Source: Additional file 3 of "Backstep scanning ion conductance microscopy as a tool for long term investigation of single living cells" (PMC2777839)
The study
The authors use scanning ion conductance microscopy (SICM), in which a fluid-filled pipette senses a surface through a rise in electrical resistance, intended to be contact-free, to image the topography of living cultured neural cells repeatedly over long periods.

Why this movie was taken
It tests repeated scanning of an entire cell body. One living, untreated rat oligodendrocyte precursor cell, on a poly-L-lysine-coated plastic dish, was scanned six times within 75 min (about 10 min per scan). There is no dye: each picture is a single 3D surface plot, with brightness following height (dark low, pale high). Axes are in µm: about 30 by 30 laterally, 0 to 10 in height. Steps were 1 µm laterally and 100 nm vertically; surfaces are spline-interpolated and heights below 1 µm were set to zero. The file has 151 frames (about 23 distinct) for six scans, so many are repeats and some may be transitions; the exact timing of each frame is not given. No clock is printed.

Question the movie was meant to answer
Do the position, outline or height of the cell body change between scans, and do its different parts behave alike?

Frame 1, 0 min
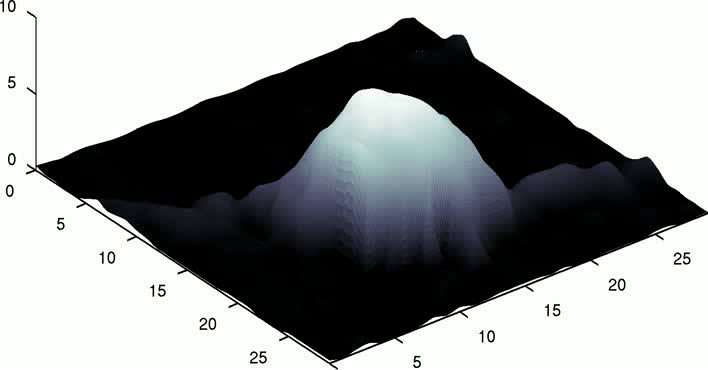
An oligodendrocyte precursor cell, the migratory, dividing progenitor of myelin-forming glia, sits on poly-L-lysine with its cell body standing as a single smooth dome, by my estimate about 7 µm high and 10 µm long at mid-height. The nucleus probably sets that height: in these precursors it lies close to the tallest part of the soma (PMC2912302). Cortical actin, membrane tension and osmotic balance shape the surface around it. The polycation holds the negatively charged cell surface to the dish, and adhesions and the cytoskeleton determine how far the base spreads.

Low ridges leave the soma on roughly opposite sides and run toward the edges of the field. They are probably the roots of processes, which would fit the bipolar form usual in these precursors, although a neighbouring cell's process cannot be excluded. Any lamella or process thinner than 1 µm is missing because such heights were set to zero.

The dome is already uneven: its summit lies toward one end, with a gentler shoulder descending from it. This may reflect an off-centre nucleus or uneven cytoplasm.

The repeat scans ask whether an untreated soma holds its position, outline and height, or whether some regions remodel while others stay anchored. This one surface is the baseline and cannot yet show motion. The continuous, raised cell body gives no sign of collapse or detachment.

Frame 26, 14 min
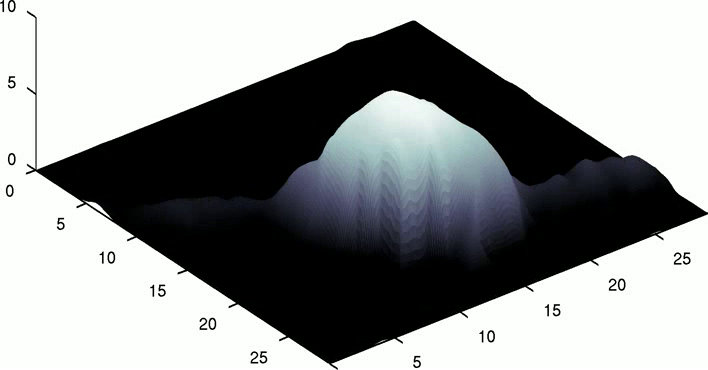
The soma has shifted as a unit by about 1 µm along the axis of the two ridges while staying attached and about equally tall. In this second surface both lower flanks lie about 1 µm farther in the same direction, which I will call the leading side, and the length at mid-height is unchanged at about 10 µm. The summit has moved about 1.3 µm. This is more like a small displacement of the whole soma, such as a crawling precursor could make, than a transfer of contents from one flank to the other. Stage drift along this axis would look much the same: the ridges run along it and make poor landmarks, and 1 µm is only one sampling step. Neither migration nor drift is established.

Some shape change accompanies the shift. The top has narrowed on the trailing side, and a distinct shoulder now interrupts the trailing flank, probably through local cortical contraction or movement of cytoplasm, although neither is visible in a height map.

The low relief at the far corner has disappeared; a thin process may have withdrawn, but the floor is also flatter overall, so a baseline difference is equally plausible.

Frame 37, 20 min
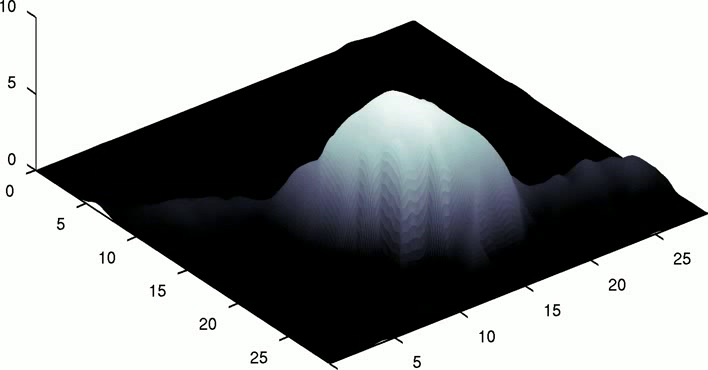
The cell body shows no new change here: its summit, the stepped shoulder on the trailing flank, the leading flank and both ridges match the previous surface down to the fine relief. A living soma's cortex and membrane would hardly reproduce such detail in a fresh scan, so this is almost certainly the same scan still being displayed. It therefore tells us neither that the precursor paused after its small displacement nor that the new shape is stable, and that displacement still rests on one pair of scans.

Because each surface takes about 10 min to collect, it also joins parts of the cell measured at different moments. Some of the shoulder's sharpness could reflect the soma moving during the scan, rather than a shape it held all at once.

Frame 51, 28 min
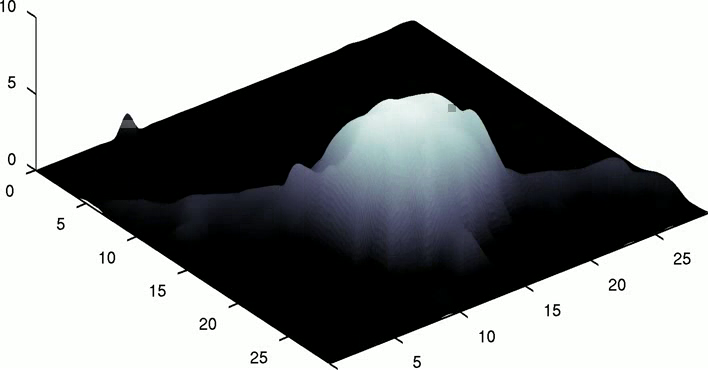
The soma is remodelling its upper surface while keeping its attachment and nearly all its height: the single peak has broadened into an uneven, almost level crest whose highest part lies about 2 µm farther toward the leading side. The change is now concentrated high on the cell, unlike the earlier shift of the whole dome, and probably reflects uneven cortical tension and movement of nucleus or cytoplasm toward that side.

The soma's parts do not move alike. The leading flank is 1 to 2 µm fuller near the top, carries a small new bulge and is steeper, but its foot has not advanced and may have drawn in slightly. This speaks for internal shifting over a held base, and against stage drift, which would carry top and foot together. On the trailing side, the lower flank has hardly moved and the broad shoulder has shrunk to a knob at the root of the ridge. Both ridges persist, though the one on the leading side has a smoother crest.

The isolated peak at the far edge, just over 1 µm high, could be a raised process, debris or a false height reading; one scan cannot decide.

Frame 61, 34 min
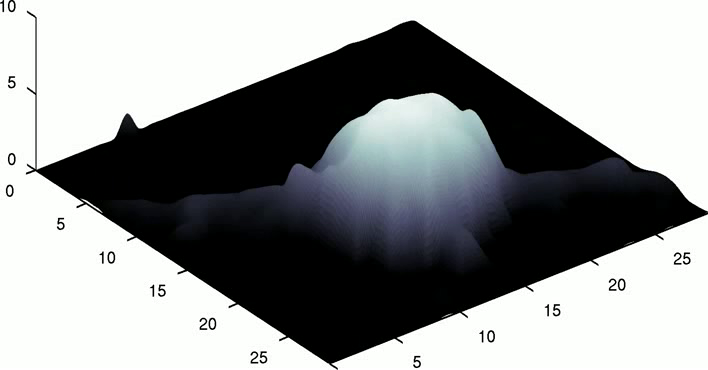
The soma shows no new remodelling here: its uneven crest, the bulge on the leading flank, the knob at the root of the trailing ridge and both ridges all keep the same outline. As at 20 min, such exact agreement means the third scan is almost certainly still on display, so it says nothing about whether the cell has paused. The isolated peak at the far edge is also unchanged, but this repeat is not a second detection and does not help separate a process from debris or a false reading.

The three distinct surfaces so far give only two steps, both toward the leading side: first the whole dome, then mainly its upper part. With roughly 10 min per scan, they cannot show whether the cell crept steadily or moved in brief contractile bursts. The crest is now so level that its highest point is a poor marker of where the soma's bulk lies. The flanks are better guides, and a retreat of both would be needed to show a true back-and-forth movement.

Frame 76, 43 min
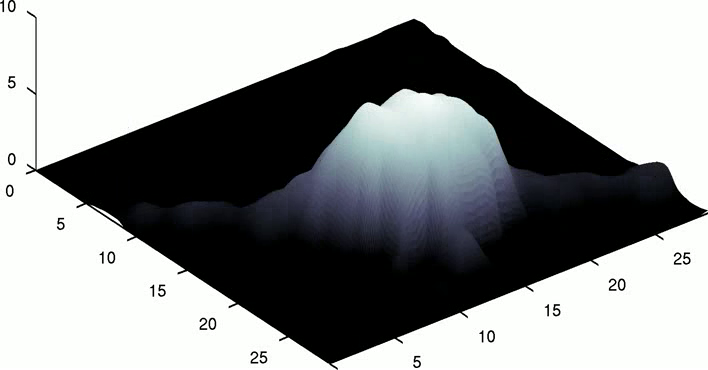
The soma keeps remodelling, chiefly by broadening its top in both directions. In this fourth distinct surface the highest point is about 1.4 µm back toward the trailing side at nearly the same height, but the soma itself has not gone back: the trailing flank at mid-height is where it was, and the leading flank lies about 0.5 µm farther out. The summit's return is therefore better read as a different part of a nearly level crest becoming the highest, probably through local cortical contraction and relaxation, than as a reversal of the soma or nucleus.

A second peak now stands beside the summit on the trailing side, where the knob has merged into a straighter slope. The leading flank has filled out: its bulge has flattened into a shoulder and its foot has edged outward by less than 0.5 µm. The visible profile is about 10% larger than before, so slight swelling is possible, but the hidden rear face prevents a volume estimate. The near foot keeps its lobe in place, which fits a partly anchored base and argues against stage drift.

Both ridges persist with altered crests. The isolated far peak is gone, so it was transient, perhaps debris or a false reading.

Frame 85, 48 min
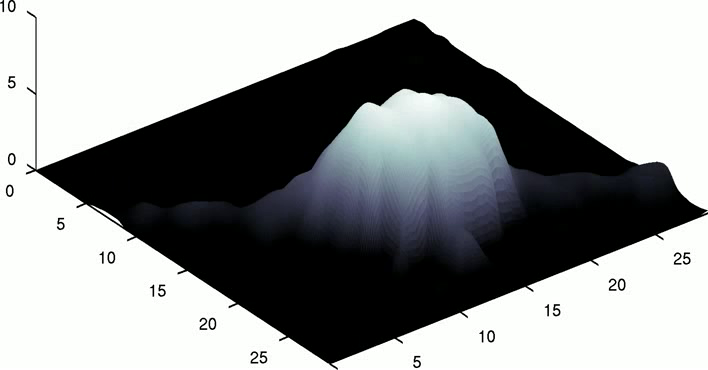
The precursor's soma shows no new change: its twin-peaked crest, the shoulder on the leading flank, the lobed near foot and both ridges keep the same outline. The fourth scan is almost certainly still on display, so the broad shape has not been shown to persist and the cell has not been shown to rest.

The notch between the two peaks is only about 1 to 2 µm wide, so it rests on very few measured points joined by interpolation. It could be a real dip in the cortex, perhaps beside the nucleus, or it could arise if the soma shifted between neighbouring points of a slow scan. The same caution applies to the summit's step back, which depends on small height differences along a broad crest and does not establish a fluctuation of the soma. Firmer is the fuller leading flank, which has moved outward while the trailing flank stayed put. The remaining two scans can test whether that side holds or draws back.

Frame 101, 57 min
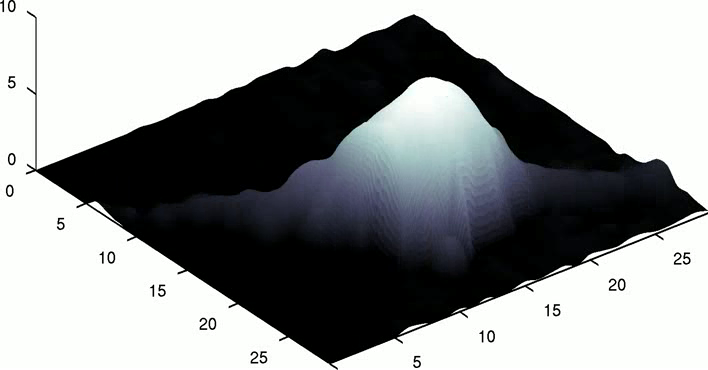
The soma has drawn its broad crest into a single rounded peak, the fifth distinct surface in the series. The summit lies about 1.4 µm toward the leading side and about 0.7 µm higher. The raised, rippled floor, on average only about 0.1 µm up but nearly 0.5 µm in places, could account for part of that gain. Probably the cortex tightened around the upper soma and pushed cytoplasm or nucleus upward.

The narrowing comes from one side. The trailing second peak has subsided into a long slope and the trailing flank has moved about 0.6 to 1.5 µm toward the leading side. The leading flank has not drawn in: it holds or gains a few tenths of a micrometre, and about 1 µm near its base, so the shoulder there is lost mainly by smoothing into a straighter slope. A trailing edge that comes in while the front holds is what forward movement of a soma would look like, although the step is still within the sampling limit.

The root of the trailing ridge has thickened into a ledge, perhaps because the retreating flank left cytoplasm there. The near foot now shows one lobe instead of two, yet it reaches as far, and both ridges persist.

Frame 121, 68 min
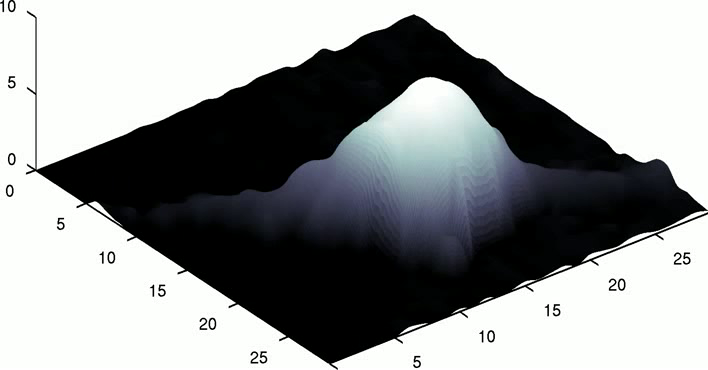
The precursor's soma shows no new remodelling: the rounded peak, the long trailing slope, the thickened root of the trailing ridge and the single-lobed near foot all keep the same outline, down to the small kinks on both flanks. The fifth scan is almost certainly still on display, so it does not show that the cell held its contracted shape or that cortical tension has settled. The slight smoothing of shading on the lower flanks comes with no change in outline, so it is not evidence of membrane movement.

The fine terraces on the steep flanks are probably not membrane folds or ruffles, since they are much finer than the 1 µm lateral sampling and more likely come from the 100 nm height steps and interpolation. The evidence for remodelling therefore rests on the broader shifts of summit, shoulders and foot between distinct scans. If the sixth scan follows, it can test whether the single peak persists or spreads again.

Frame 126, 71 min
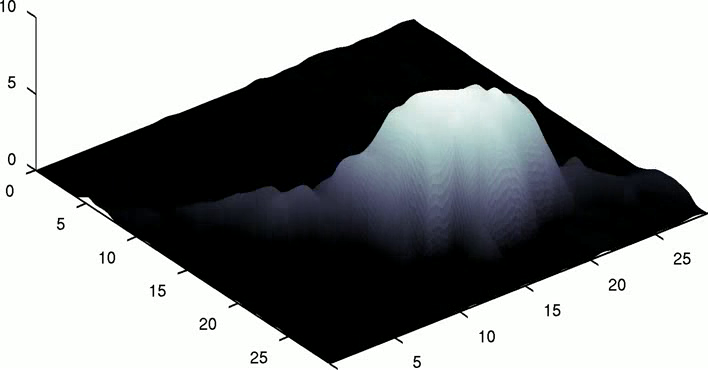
The soma has advanced toward the leading side and spread its single peak into a broad plateau, so the drawn-up shape did not last. In this sixth distinct surface the highest point lies about 3 µm farther that way and about 0.5 µm lower, though the flatter floor could account for a little of that drop. Relaxation of the upper cortex probably let cytoplasm or nucleus spread sideways.

Both ends moved together: the leading flank and its foot reach 2 to 2.5 µm farther, and the trailing flank follows by nearly 2 µm. The ledge on the trailing side has gone along with it, about 2 µm and at the same height, so it belongs to the moving soma rather than draining into it, and only the stretch of ridge left behind is lower. The near foot has drawn in by roughly 1 µm. This is the largest step of the series and looks like a short forward jump of the soma, at about 9 µm/h within the range of moving precursors, whose migration is saltatory (PMC3648797). Some stage drift along the axis remains possible, but it would not broaden the crest.

Across six scans the soma changes position and outline more than height, and its parts behave differently. Its flanks have moved about 4 µm in one direction, without a clear retreat. The small crest bumps may be interpolation.

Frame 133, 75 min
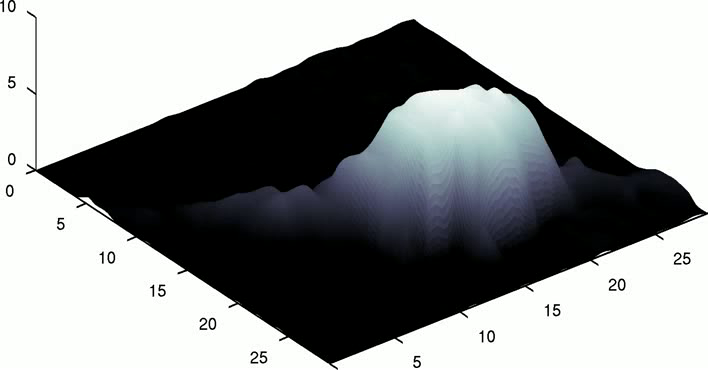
The precursor's soma shows no new remodelling: its plateau, the small crest bumps, both flanks, the near foot and both ridges keep the same outline. The sixth scan is almost certainly still on display, with only its shading rendered more crisply, so whether the cell would have held this shape, advanced further or swung back remains unknown.

The ridges lie along the axis of the soma's shifts, so they are weak landmarks against drift in that direction. The better evidence for real change is that the crest, shoulders and feet moved relative to one another. In the same laboratory's scans, mature oligodendrocytes shifted on average only about 0.6 µm between scans (PMC3648797), so the first 1 µm step is open to doubt, while the last step of about 2 µm is harder to explain by the instrument alone.

The soma ends the series tall, continuous and attached, which suggests that it tolerated repeated scanning. Its changes probably reflect normal cortical and cytoplasmic activity in a motile precursor, but without an unscanned control cell, a response to the pipette cannot be excluded.

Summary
The soma of this oligodendrocyte precursor is a dome probably raised by the nucleus, shaped by cortical actomyosin, membrane tension and osmotic balance and held by adhesion to poly-L-lysine. Two opposite ridges are probably process roots. New surfaces appeared at 0, 14, 28, 43, 57 and 71 min; the other frames are repeats. By 14 min the whole dome had shifted about 1 µm toward one end. By 28 min the upper leading flank had filled over a held foot and the crest broadened. At 43 min the crest broadened further, with a second peak. By 57 min the trailing flank had come in while the leading flank held, leaving one rounded peak and a ledge on the trailing ridge root. By 71 min both flanks had advanced about 2 µm, the ledge with them, and the top had spread into a plateau.

The highest point stepped back once, at 43 min, but the flanks at mid-height did not retreat. The soma therefore moved one way, about 4 µm in all, while its crest changed shape. The mechanism, probably cortical contraction and relaxation, was not observed.

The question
Yes for position and outline; height changed little. Between 0 and 75 min the summit moved about 6 µm and the flanks about 4 µm, roughly half of it in the last step. The outline passed from dome to uneven crest (28 min), twin peaks (43 min), single peak (57 min) and plateau (71 min). Height stayed at about 6.4 to 7.4 µm, highest at 57 min, with floor offsets of a few tenths of a micrometre. The parts did not behave alike: the crest changed most, the leading side filled before the trailing side followed, and the near foot moved least. The answer is partial, because one view hides the rear, scans take 10 min, the times are nominal, and drift along the ridge axis is not excluded.

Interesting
1. The last step (57 to 71 min) carried the leading foot, trailing flank and its ledge about 2 µm together, at about 9 µm/h, after smaller steps. This could be a saltatory advance of soma and nucleus: precursors on poly-L-lysine alternate rest and movement, and moving ones averaged 11 µm/h in similar scans (PMC3648797). Confidence is moderate, since it is one step and drift remains possible. Fiducial beads, a nuclear dye and longer recording, with and without blebbistatin, would test it.

2. The leading side filled between 14 and 43 min, while the trailing flank hardly moved and the visible profile grew by about 12%, before the jump. In accelerating precursors the front of the soma swells by about 15% before the cell body moves (PMC3648797), so this may be the same sequence. Confidence is low, with one cycle, a slower step between and a hidden rear face. Front and rear volumes from the raw height maps, and manipulating water or ion flux, would test it.

3. Summit height stayed within about 1 µm while the outline changed, perhaps because a stiff nucleus sets it. Confidence is moderate for the height and low for the cause. Combined nuclear imaging and SICM, with mild osmotic or actin perturbation, would test it; unscanned cells filmed optically would show whether the pipette contributes to the remodelling.

